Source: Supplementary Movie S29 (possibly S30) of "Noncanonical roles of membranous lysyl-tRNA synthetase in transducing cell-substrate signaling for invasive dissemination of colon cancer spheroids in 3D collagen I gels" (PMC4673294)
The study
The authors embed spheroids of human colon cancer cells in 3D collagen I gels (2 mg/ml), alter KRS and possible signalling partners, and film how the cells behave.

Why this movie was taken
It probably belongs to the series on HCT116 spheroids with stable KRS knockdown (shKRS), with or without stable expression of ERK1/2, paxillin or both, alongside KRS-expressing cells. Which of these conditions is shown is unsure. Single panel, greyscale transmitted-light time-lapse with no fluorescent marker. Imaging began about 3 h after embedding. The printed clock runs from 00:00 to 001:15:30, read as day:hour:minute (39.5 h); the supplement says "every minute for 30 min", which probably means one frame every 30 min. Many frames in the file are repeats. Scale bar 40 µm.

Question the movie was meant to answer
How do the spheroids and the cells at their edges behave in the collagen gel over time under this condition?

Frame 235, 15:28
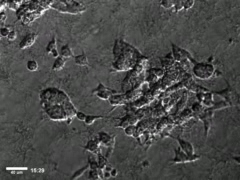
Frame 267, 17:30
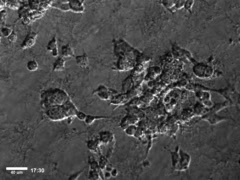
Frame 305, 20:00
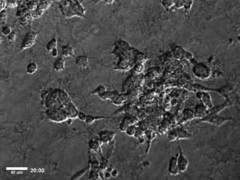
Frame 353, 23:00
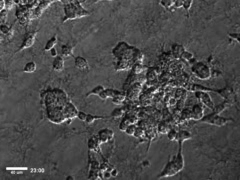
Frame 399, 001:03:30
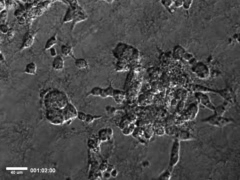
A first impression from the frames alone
Escaped cells re-link to their cluster, and the strand then fills with a cell body. Seen: the outer edge cell or pair loses its tether by 16:59 and stands clear at 17:30. A spike pointing back meets the flank cell's foot at 20:30. A strand persists while the pair extends away, then thickens, and an elongated body occupies it by about 001:01:00. Known: tumour invasion is often divided into single-cell and collective modes. Inference: here detachment was a temporary state, and the residual strand may have acted as a track and a load-bearing junction, so an endpoint count of detached cells would depend on when it was taken. The background does not predict re-attachment. A thin hidden thread between 16:59 and 20:30 is not excluded.

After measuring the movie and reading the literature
Escaped cell pair re-links, then splits apart
In one film, two cancer cells lost their visible link to a cluster, one of them touched it again about three and a half hours later, and the pair then split, with one cell settling against the cluster and the other left out in the gel.

What could not be tested comes first. Without a z-stack, membrane or nuclear label, real contact, complete detachment and cell identity cannot be proved, and no force on the strand was measured. The claim rests on 1 pair in 1 movie; the whole sequence was clear in 0 of 5 other movies opened.

Within those limits the event is there. The movie holds about 77 distinct images, 30 min apart, with little drift. A pair moved out from the flank of the largest cluster and its bright tether faded from 15:29 and was not visible by 17:00. A search for thin dark lines across the gap found the tether when it was visible (37, control maximum 10.6) and nothing above control maxima at 4 time points, 17:30-19:00. A process then grew from the right-hand cell and met a flank cell's foot at 20:30.

Several measurements weaken full detachment. Scores just before and after those 4 points were slightly above control. The search looked only near vertical and missed an oblique connection in earlier frames, and a faint oblique feature is present at 17:30. Segmentation called the pair separate in frames where a link was visible, and the gap measure did not close when the link formed. A fine thread therefore remains possible.

The first reader's account of the strand needs correcting. The elongated body is most simply the right-hand cell moving into its own process: two outer cells and two flank cells are seen before and after. The left-hand cell crawled away on a thin tail, which broke at about 001:06:30. The upper cell then shortened and stayed at the flank, while its partner was cut off by the image edge. One of two cells thus came back.

In S30 a strand to an outer pair is lost at its upper end and a spindle cell later runs along it from the cluster side, but that pair kept another strand, so it is not a repeat of detachment. S1 has a cell whose thread is present and later gone, with no clear return. Mock S28 has no escape.

The source paper scores dissemination as cases over total and, in the passages read, does not describe a return. Fig 5E, the panel for this experiment, shows another field; the file is probably S29, shKRS2-3 with ERK1. Joining through protrusions is known for PC3 clusters, and a dissociation study sets reattachment aside. This is one case of a known kind of behaviour, and a caution for endpoint counts.

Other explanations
1) A thin, oblique or out-of-focus thread persisted. For: f251-259 and f297-305 above control, the oblique feature at f267, oblique links missed at f203-219. Against: near-vertical scores fall from 37 to control level and a growing tip is seen. About 0.4; compatible with the later movements.
2) Overlap at different depths, no contact. Against: long-lasting junction and the cell settling at the flank. About 0.15.
3) A residual strand served as a track for another cell. Against: no strand detected before f297, body continuous with the right-hand cell, no extra cell; 30 min sampling and no nuclear label leave some doubt. About 0.1. In S30 a spindle does come from the cluster side along a strand.
4) Load-bearing junction: untested.
5) Drift or splice artefact: about 0.02.

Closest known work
Nearest opened: PMC4607978 (passages). Same: clusters in 3D gel join through long protrusions. Different: PC3 cells in basement-membrane gel, and joining clusters not shown in those passages to have just separated. What is left as new is one HCT116 pair that lost its visible link, re-contacted, and split.
PMC12410839 (opened, passages): dissociation from an invading strand; says reattachment is not considered.
PMC8074759 and PMC10605924 (not opened, search abstracts): protrusions that gather floating A549 cells; long protrusions from spheroids into collagen.
PMC4673294 (source, opened): dissemination only.

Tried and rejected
Texture segmentation as a test of attachment: failed its visible control. Row-gap measure: not zero in linked frames, strict threshold unusable. Strand as a track for a third cell in this movie: not favoured by cell count. S30 as a full repeat: withdrawn, the pair kept another strand. Searches 28 and 38 gave nothing relevant; 29 and 33 only loosely related work.

